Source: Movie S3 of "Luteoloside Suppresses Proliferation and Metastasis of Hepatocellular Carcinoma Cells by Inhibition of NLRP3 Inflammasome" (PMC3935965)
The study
The authors test whether luteoloside, a plant flavonoid, affects the proliferation, migration and invasion of human hepatocellular carcinoma (liver cancer) cell lines, in culture and in mice, and by what mechanism.

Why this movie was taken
It is the control (no luteoloside) of a scratch-wound assay on Huh-7 human hepatoma cells; a companion movie shows luteoloside-treated Huh-7 cells. A layer of cultured cells is scratched to leave a wound, and the field is then filmed over time. Single panel, greyscale; no fluorescent marker is mentioned for this assay, and the frames look like transmitted light. Filmed on a CellVoyager CV1000 confocal scanner system with a 10x/0.4 dry objective. One image every 0.5 hour for 48 hours (96 frames, 512 by 512 pixels). No clock or scale bar is visible in the first and last frames, and the pixel size is not given.

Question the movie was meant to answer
Without the drug, what do the Huh-7 cells and the wound between them do over 48 hours?

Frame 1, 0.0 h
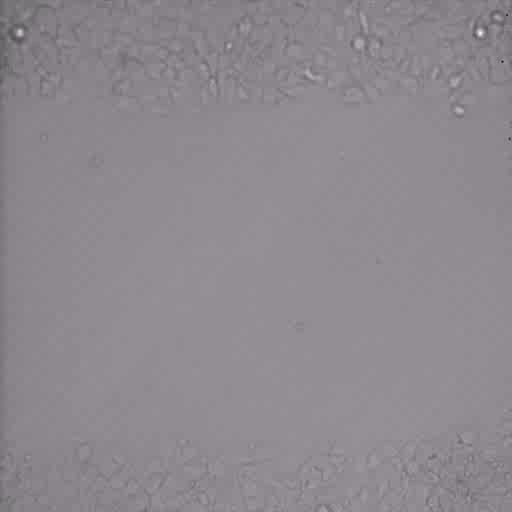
Huh-7 hepatoma cells form two crowded, adherent sheets facing each other across a bare strip where the scratch has removed their neighbours. Without a label, contrast comes from refraction at cell borders, so the sheets look textured and the wound smooth.

In epithelial-type cultures generally, losing neighbours on one side gives border cells a free edge. Rac- and Arp2/3-driven actin pushes out lamellipodia, integrins grip the substrate, myosin pulls the cell body forward, and cadherin junctions let followers be drawn along. Hepatoma cells often keep some of this cohesion while also moving with less restraint. Over 48 hours division can also add cells, so closure would reflect migration and proliferation together. This drug-free control sets the pace against which luteoloside is judged.

At this moment the wound is fully open, spanning roughly two thirds of the field between the sheets. Both margins are slightly ragged, and no broad protrusions can be made out, so the border cells have probably not yet polarised into the gap, although thin lamellipodia could escape detection at this contrast. A few round, refractile cells sit on or beside one sheet; they may be mitotic, dying or loosened by the scratch. The few faint specks in the gap are probably remnants rather than a migrating population.

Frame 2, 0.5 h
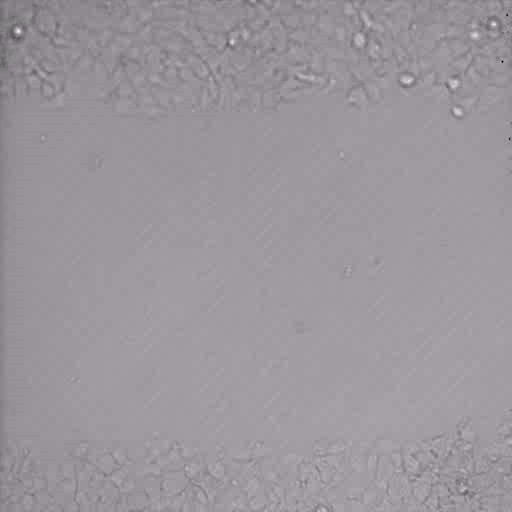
The border cells have not measurably advanced: both sheet margins lie where they did at the start, and the wound remains fully open. Half an hour is short for a sheet to respond. In another epithelial culture, MDCK sheets freed from a barrier, no lamellipodia were noticeable at the margin for about 30-45 minutes before leader cells emerged (PMC6110746), and pulling cell bodies and followers forward takes longer because new adhesions must form and cell-cell tension must be rearranged. These Huh-7 cells may be in such a preparatory phase, although neither polarity nor adhesion is visible here. The clearer cell outlines, and the faint streaks across the gap, come from image rendering rather than spreading or protrusions.

One more round, refractile cell now sits near the margin of the sheet that already carried several. It may have rounded up for mitosis, since that can happen within one interval, but a scratch-loosened cell drifting in would look the same. Daughter cells or re-spreading would support mitosis.

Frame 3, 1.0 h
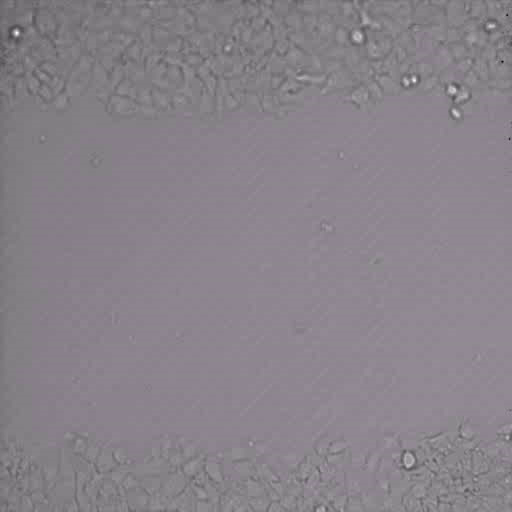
Some Huh-7 cells are probably dividing while the sheets have yet to advance. In the sheet with most of the round cells, one near the margin that was single and broad half an hour ago is now a tight pair of small bright bodies. This fits cytokinesis, in which an actomyosin ring pinches a rounded cell in two, and favours mitosis over a loosened cell for at least this one. Two touching loose cells or a blebbing, dying cell could look similar, so re-spreading of both halves would be the better proof.

In the opposite sheet, a cell just behind the margin has become large, round and refractile within one interval, as expected when a cell lets go of its flat shape and stiffens its cortex to enter mitosis; detachment remains possible.

Neither margin has clearly moved into the wound, so any proliferation is so far adding cells within the sheets without visibly closing the gap.

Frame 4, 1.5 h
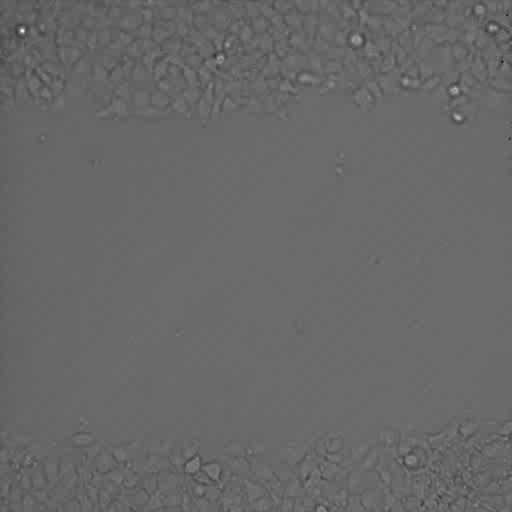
Cell division now looks more likely, because the tight pair near one margin is loosening as daughters would: one body remains round and bright, while its partner has become longer, flatter and duller beside it. After cytokinesis the cortex softens and integrin adhesions re-form, letting daughters spread back into the sheet, often not quite in step. Full re-spreading of both is still needed to exclude two loose cells.

In the opposite sheet, the large cell that rounded up has lost some of its brightness and has not split into a clear pair, so its mitosis remains unproven. Two neighbouring cells further along that sheet now stand out as angular, sharply bordered bodies. They may be retracting from their neighbours or rounding up, or may be newly spreading daughters; one frame cannot decide.

Neither margin has clearly advanced, so the border cells are reshaping locally without yet carrying the sheets into the wound.

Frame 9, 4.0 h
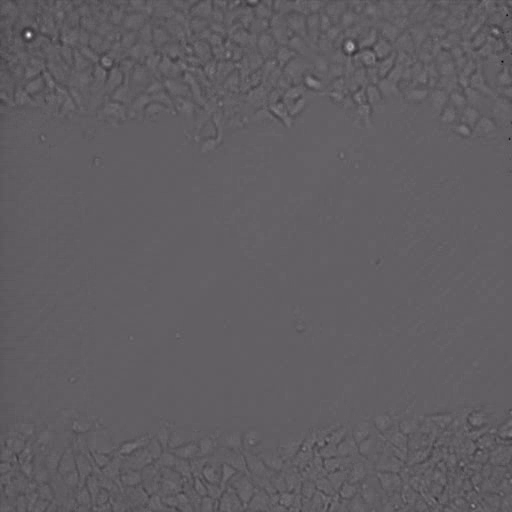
The Huh-7 sheets have begun to move into the wound while border cells divide. In the sheet that had most of the round cells, one cell at the margin rounded up, became a tight pair within about half an hour, then flattened and sent a narrow protrusion into the gap. Further along, two round cells each showed a bright bar and are now a cluster of about four flatter cells. Rounding, splitting and re-spreading in that order makes mitosis much more convincing than loose debris, and the daughters re-adhere at the free edge.

Elsewhere in that margin, a small tongue of cells now reaches into the gap, which suggests lamellipodial pulling by a few leaders; the opposite margin has advanced only slightly and more evenly. Proliferation and migration are therefore both acting, but the wound remains mostly open.

Two deeper refractile cells stayed round throughout, so they are more likely dying, loosened or arrested than in normal mitosis.

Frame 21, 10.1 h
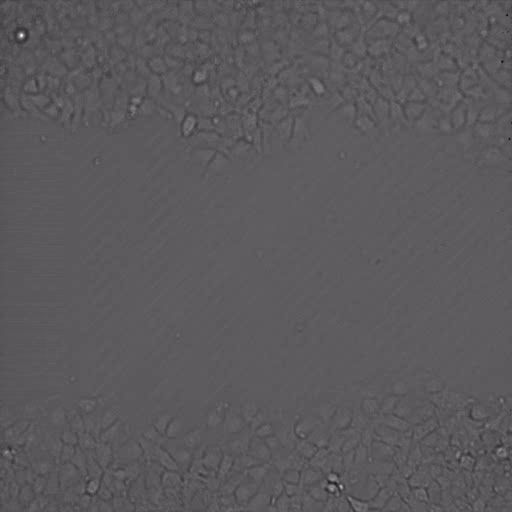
The Huh-7 sheets are now migrating steadily into the wound from both sides, still as connected fronts rather than scattered single cells. Over six hours each margin gains on average about one cell length, leaving the gap roughly an eighth narrower. The small tongue has broadened as neighbours moved up beside its tip, and from about 8 h cells along its flank lie side by side with borders pointing into the wound. This fits front-rear polarity spreading along the edge, with junctions probably drawing neighbours after the leaders. The opposite margin advances more evenly, its front cells flat and faint, as expected of well-spread, adherent cells.

Proliferation probably continues: one cell just behind the tongue has rounded up within the last half hour, and deep in the opposite sheet a cell that was single and round at 9.6 h is now a tight bright pair, as cytokinesis would give. Other small refractile specks beside it could be debris or dying cells.

Of the two persistently round cells noted earlier, one stays round, favouring death or loosening; the other is no longer distinguishable by about 8 h, so delayed division or detachment remains possible for it.

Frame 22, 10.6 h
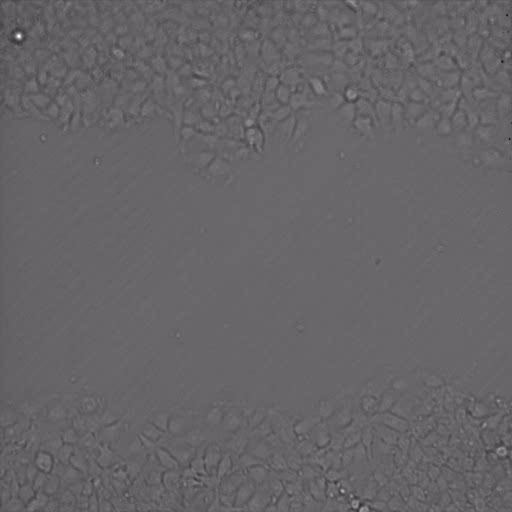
Individual Huh-7 cells are changing shape much faster than the sheets are moving. The bright, rounded cell on one flank of the tongue has lost its compact form within half an hour, and flatter, duller cells now occupy its place. It may have divided and re-spread, but no clear pair was caught. Deeper in, another bright cell has given way to two narrow bodies lying side by side across a dark line, which fits cytokinesis better.

Meanwhile a cell on the tongue's other flank has thickened and become sharply bordered, and one nearer the margin beside the tongue is newly round and refractile. Both may be entering mitosis, although the first could simply be contracting as the edge pulls on it.

The tongue's tip cells stay flat and gain at most a fraction of a cell length; the opposite margin barely shifts. Deep in that sheet, the tight bright pair seen half an hour ago has lost its brightness among flat neighbours, completing a round, paired, flattened sequence that favours division. A short row of small round bodies now leads away from its place, and these look more like loosened or dying cells or debris.

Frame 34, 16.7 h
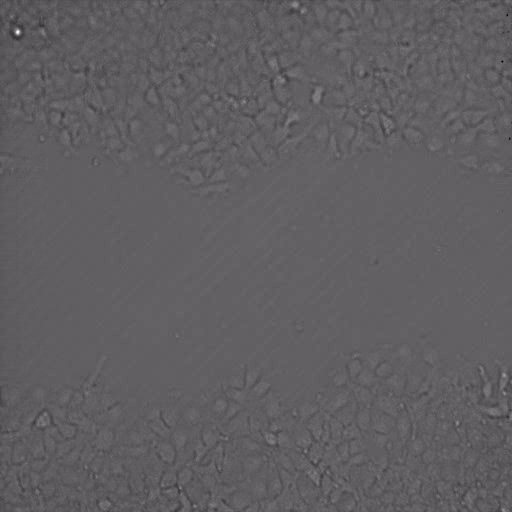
The Huh-7 sheets keep closing the wound together, and leading cells divide without leaving the front. Over six hours the gap narrows by roughly another fifth. One cell at the tongue's tip rounds up at about 13.6 h; within half an hour flatter, duller cells occupy its place, and they then elongate at the edge. This fits mitosis in a leader, which must loosen its adhesions to divide and would briefly stop pulling; the tip gains no more ground than the flank beside it, so the tongue is blunter.

The opposite margin is no longer even. By 13.6 h one broad stretch of flat cells bulges ahead of the rest; beside it a smaller cluster now fans out into the gap, and a spindle-shaped cell further along extends a long, thin process, suggesting that new leaders have polarised there.

One bright, angular cell behind the first margin barely moves as the front advances beyond it, so it is probably poorly coupled or dying. The row of small round bodies in the opposite sheet was already gone by 11.1 h, consistent with loosened cells or debris, though their fate was not seen; only small specks persist at its edge.

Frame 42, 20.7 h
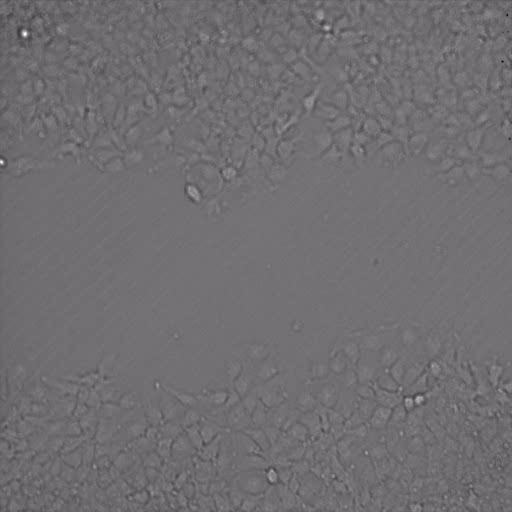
The Huh-7 sheets keep closing the wound at a similar pace, narrowing the gap by roughly an eighth in four hours, while individual edge cells take turns leading. In the second sheet, the broad, flat front pushes further ahead and the smaller fan beside it flattens along its shoulder. The long process seen elsewhere in that sheet is lost at about 18.7 h, extends again at the same place from 19.2 to 20.2 h, and is now short; another border cell further along extends a tapered one. Protrusions therefore come and go, even at one site, as the front advances.

At the tongue, a flat, triangular leader contracts into a compact, refractile body within the last half hour, and a cell behind it also rounds up. Mitotic entry is likely for both, though neither has split, and abrupt retraction could look similar. A tight bright pair just behind the opposite front fits cytokinesis better.

The slow, angular cell I called poorly coupled or dying has since elongated and grown processes, so it is probably alive and adherent.

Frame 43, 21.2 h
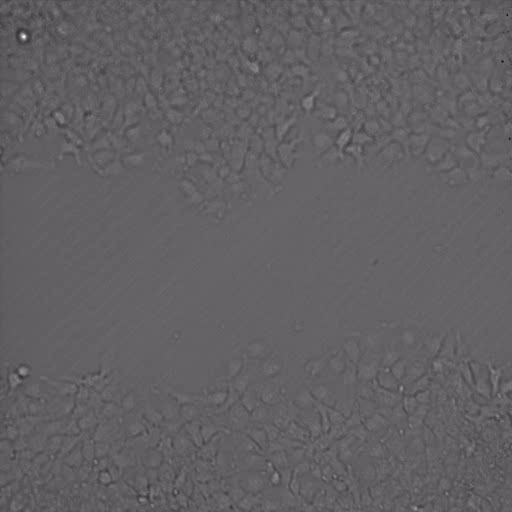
Cells at the tongue appear to be finishing division and rejoining the front. The compact leader is replaced within half an hour by two flatter, duller bodies in line with its former long axis, as expected if a cleavage furrow split it and both daughters began re-adhering. This strengthens mitosis over simple retraction, although rounding and re-spreading within about an hour is quick and no furrow was caught. The round cell behind it has also flattened, probably into two small bodies, though that count is less certain.

Near the opposite front, the bright pair has dulled into the sheet, supporting cytokinesis there. New refractile cells appear at both margins: a round one touching an angular neighbour at the opposite edge, and an elongated one just behind the tongue's margin. They may be dividing or contracting.

Neither front measurably advances, and the recent tapered process there is fainter and probably retracting. Over this interval, local cell turnover outpaces sheet migration.

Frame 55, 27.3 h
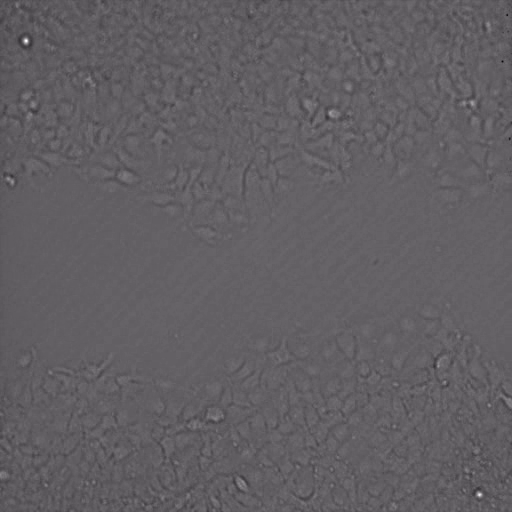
The Huh-7 sheets keep migrating as cohesive fronts, narrowing the gap by very roughly another sixth in six hours, much as before. The tongue's tip gains perhaps a cell length, while long cells behind it on one flank line up into the wound, consistent with continued front-rear polarity and followers pulled or crowding forward. On the other flank, cells fill the shoulder. In the second sheet, the broad fan leads, and a star-shaped cell with several processes has appeared at its edge, probably still sampling directions.

Division accompanies this: an oval refractile cell behind the first margin was round by 22.2 h, looked paired at 23.2 h, then merged into the sheet. The round cell at the opposite edge also lost its brightness, and flatter cells occupy the area.

Not every cell contributes. One bright cluster at the first margin has become small and irregular since about 24 h without re-spreading, suggesting death or poor adhesion. The slow, angular cell deeper in still barely moves.

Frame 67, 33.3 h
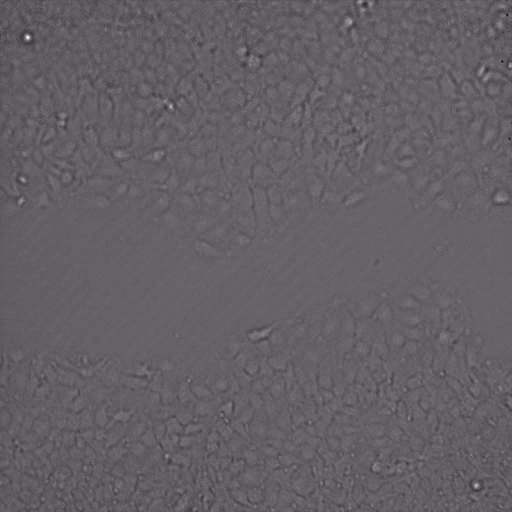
The Huh-7 sheets keep migrating as two cohesive fronts, narrowing the gap by between a fifth and a quarter in six hours, and they have not yet touched. The work is uneven: the tongue's tip gains only about a cell length while cells on both flanks advance further, so the first margin straightens, as expected if more of the edge is now pulling. Long cells beside the tip still point into the wound. In the second sheet the broad fan and its shoulder move forward, but the stretch bearing spiky cells barely advances, so protrusion there is probably not becoming traction.

Division continues at the edge. The bright cell on the tongue's flank is crossed by a dark line at 28.3 h, then replaced by two flat bodies by 28.8 h, which fits cytokinesis. An edge cell of the second sheet has contracted and brightened within the last hour, perhaps entering mitosis or retracting.

The irregular bright cluster has broken into separate specks without re-spreading, favouring death, and neighbouring cells now advance around it.

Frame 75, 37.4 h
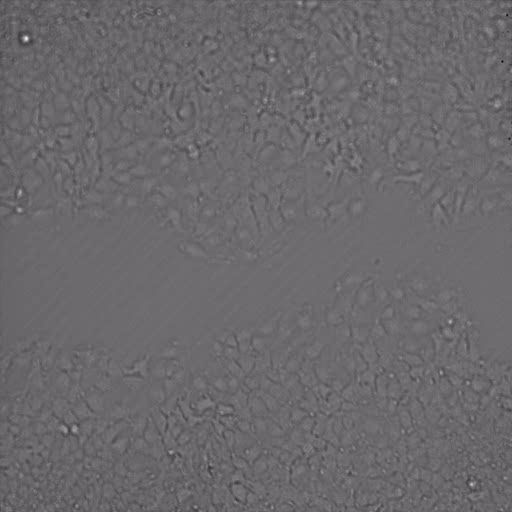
The Huh-7 sheets keep closing the wound as intact fronts, narrowing the gap by roughly a sixth in four hours, still without contact. The tongue's tip gains little, while its shoulders and the opposite fan advance. The spiky stretch of the second sheet has also moved up, with flatter cells now at its edge, so its earlier stall was temporary. A star-shaped cell beside that stretch barely shifts as neighbours overtake it, suggesting that its protrusions generate little net traction.

The strongest division evidence lies deep in that sheet: a cell round at 36.9 h is a matched bright pair half an hour later, as cytokinesis predicts. Proliferation therefore continues well behind the edge. At the first margin, refractile cells beside the wound at 35.9 h give way to elongated cells pointing into it, probably re-spreading and repolarising, although division there is unproven. The contracted edge cell of the second sheet flattened by 33.9 h, while nearby cells rounded briefly afterwards.

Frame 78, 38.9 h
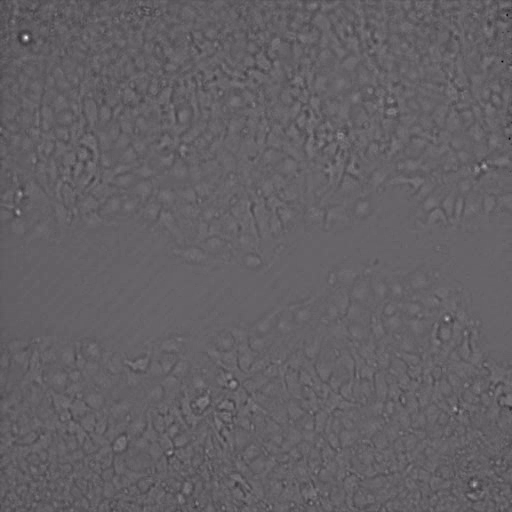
Huh-7 cells are dividing behind both fronts while the sheets creep forward. The matched pair deep in the second sheet became flat and angular within half an hour and has since blended in, so both halves probably re-adhered, strengthening the case for cytokinesis there. Just behind the first margin, a cell that was round for two successive frames is now a tight bright pair, again fitting a division, with re-spreading still to come. New refractile cells in the second sheet could be entering mitosis or contracting.

At the tongue's tip, a flat leader has contracted into an oval, sharply bordered body at the edge, possibly preparing to divide; it has not split, so simple retraction remains possible.

The gap narrows only slightly. The opposite fan gains a fraction of a cell length, and cells along its flank now share a smoother, stretched edge, probably from spreading or tension along neighbouring cells. The star-shaped cell still barely moves, and the fronts have not met.

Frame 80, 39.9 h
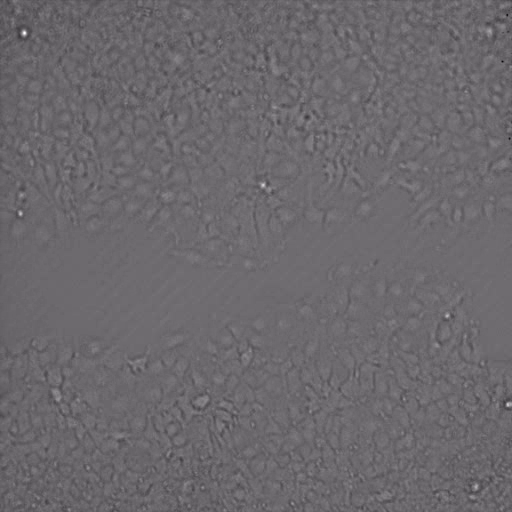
Several Huh-7 cells complete probable divisions within the hour, while the fronts gain almost no ground. The tight pair just behind the first margin blends into the sheet within half an hour, supplying the expected re-spreading. Deeper in that sheet, a small refractile cell becomes two bright bodies and then disappears among its neighbours. In the second sheet, an oval refractile cell becomes a bright cluster, then a low, elongated cell, so one of the refractile cells noted earlier was probably entering mitosis.

Behind the tongue's tip, a previously inconspicuous cell rounds up while keeping thin processes, then shrinks to a small, uneven bright cluster. Cytokinesis could do this, but so could blebbing and death; re-spreading would decide.

The contracted leader at the tip flattens again without visibly splitting, favouring a brief retraction over the mitosis I suggested. The star-shaped cell remains in place, and the sheets still have not met.

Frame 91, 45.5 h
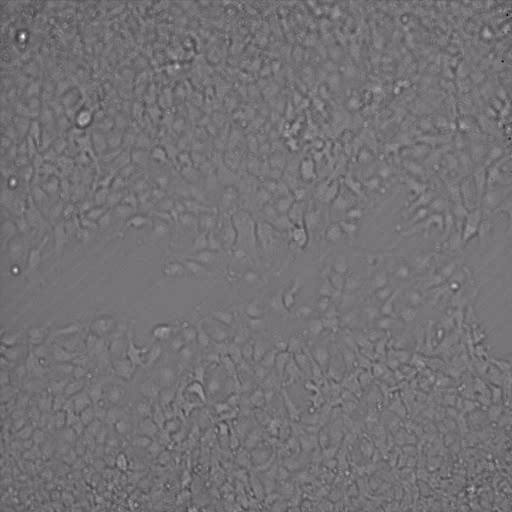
The Huh-7 fronts are now converging, with the open strip narrowed by about a third, somewhat faster than before. The second sheet's fan and flank advance toward the tongue and its shoulder, leaving perhaps a cell length or less between them, and the margins also come very close at a second place further along. Thin lamellipodia may already touch, but no definite junction is visible, and wider pockets remain. Cells probably still polarise into free space there while space runs out where the strip is narrow.

Edge cells divide as they advance. The tongue's leader contracts to a bright wedge at 40.9 h, is split across its middle by a sharp dark line at 41.4 h, and is two flat bodies by 41.9 h that stay at the edge. This is strong evidence that a leader completed cytokinesis without leaving the front. At the recessed edge beside the tongue, refractile cells give way to a tight pair at 42.4 h, then flatter cells.

The uneven cluster behind the tip vanished among flat cells by 40.4 h and left no debris, which fits daughters re-spreading at least as well as death. One deep cell in the first sheet stays round from about 41.9 h, suggesting delayed mitosis or damage. The star-shaped cell still barely moves.

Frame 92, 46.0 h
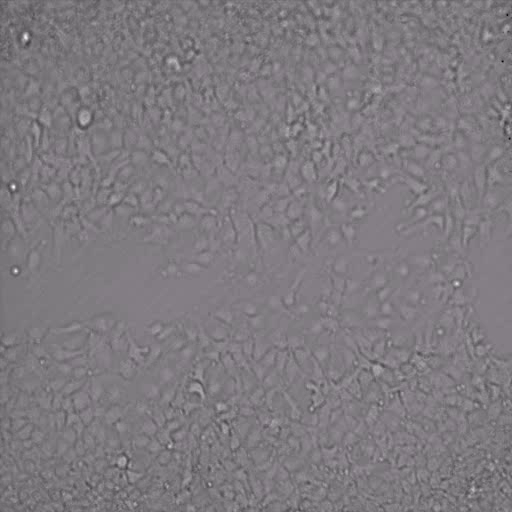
Huh-7 cells facing the last of the wound are reshaping and probably dividing, while neither front gains clear ground in this half hour. At the second sheet's edge, the single oval refractile cell has become two smaller bodies side by side, as expected if a cleavage furrow has split it; both still have to re-spread. Beside the tongue, a sharply bordered, contracted cell is replaced by flatter, angular cells. Division or simple relaxation of its cortex could do this, since no pair was caught.

At the narrowest part, an edge cell of the second sheet has dulled and now extends a longer, tapered process toward the opposite front. This is probably actin-driven protrusion into the remaining free space, though no junction is visible and the pockets on either side stay open.

Deep in the second sheet, a cell has become bright and compact while keeping processes, so contraction is as likely as mitotic entry. The deep round cell in the first sheet is still round after about four hours, strengthening the case for arrest or damage.

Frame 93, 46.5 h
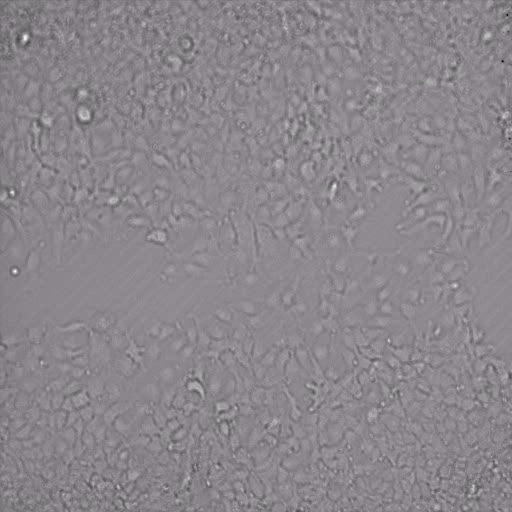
Probable daughter cells at the second sheet's edge are flattening, while other Huh-7 cells contract or relax and the fronts hold their positions. The two small bodies there have dulled and spread beside each other, the re-adhesion expected after cytokinesis, so division is now the better reading for that cell.

At the recessed edge beside the tongue, a cell that was flat and hard to see has become bright, thick and angular within half an hour. It has probably pulled in its lamellipodium through actomyosin contraction, either as a step toward mitotic rounding or as a brief retraction. At the narrowest part, the tapered process looks shorter and fainter, so that protrusion has not yet secured a contact.

The compact cell deep in the second sheet has lost its brightness without a visible pair, which leans toward transient contraction, though a missed division remains possible. The persistently round cell in the first sheet is unchanged, and a smaller round body now lies beside it; their relationship is unclear.

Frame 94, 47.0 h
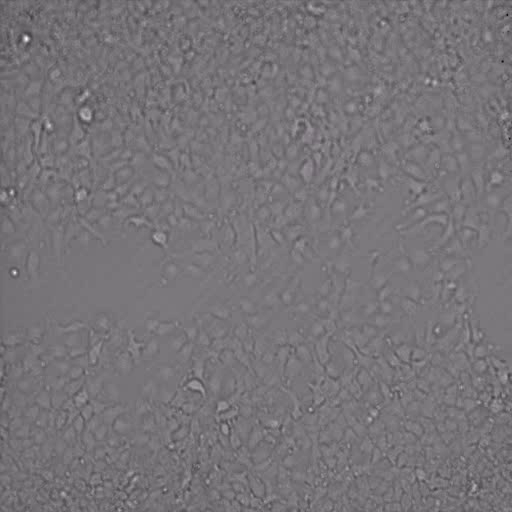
Huh-7 cells keep proliferating inside both sheets while the fronts gain no clear ground in this half hour. Deep in the first sheet, a single dull bright cell is now two small bright bodies, and a refractile cell well behind the second front has likewise become a close pair. Both fit cytokinesis, with re-spreading still to come. The small body beside the persistently round cell has drawn out into a dumbbell, so it is probably a separate cell that is dividing; the round cell itself has not changed.

Just behind the first margin, a cell seen as a bright bar has given way to narrow, flatter cell profiles pointing toward the wound. It probably divided or relaxed and re-adhered, though no pair was caught. At the recessed edge beside the tongue, the contracted angular cell is now smaller and rounder but keeps a thin tail, which leans toward mitotic rounding over brief retraction.

At an open pocket, a second-sheet edge cell has lost the thin processes it spread along the margin and now lies lengthwise across it, probably redirecting its protrusion. At the narrowest part the sheets look nearly continuous, but no junction can be confirmed.

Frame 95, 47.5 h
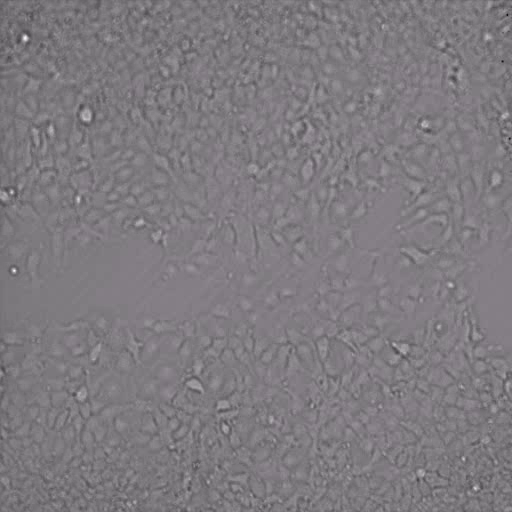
Probable daughter cells rejoin the Huh-7 sheets while other cells contract, and neither front clearly advances. The pair deep in the first sheet and the pair well behind the second front both lose their brightness among flat neighbours within half an hour, and so does the dumbbell beside the persistently round cell, which is itself unchanged. This fits the re-adhesion expected after cytokinesis, though individual daughters cannot be followed.

The contracted cell beside the tongue is now duller and irregular, with short processes, so my lean toward mitotic rounding was probably wrong; it looks more like brief retraction. In the second sheet, a cell several rows behind the front becomes bright and angular, and another deep one becomes bright and rounder; actomyosin contraction or early mitosis could explain either. A cell bordering an open pocket also turns bright and angular where the two margins meet.

The sheets now look continuous at two places, the narrowest part and a second strip further along, so the remaining wound is nearly divided into three pockets. No junction can be resolved at either bridge.

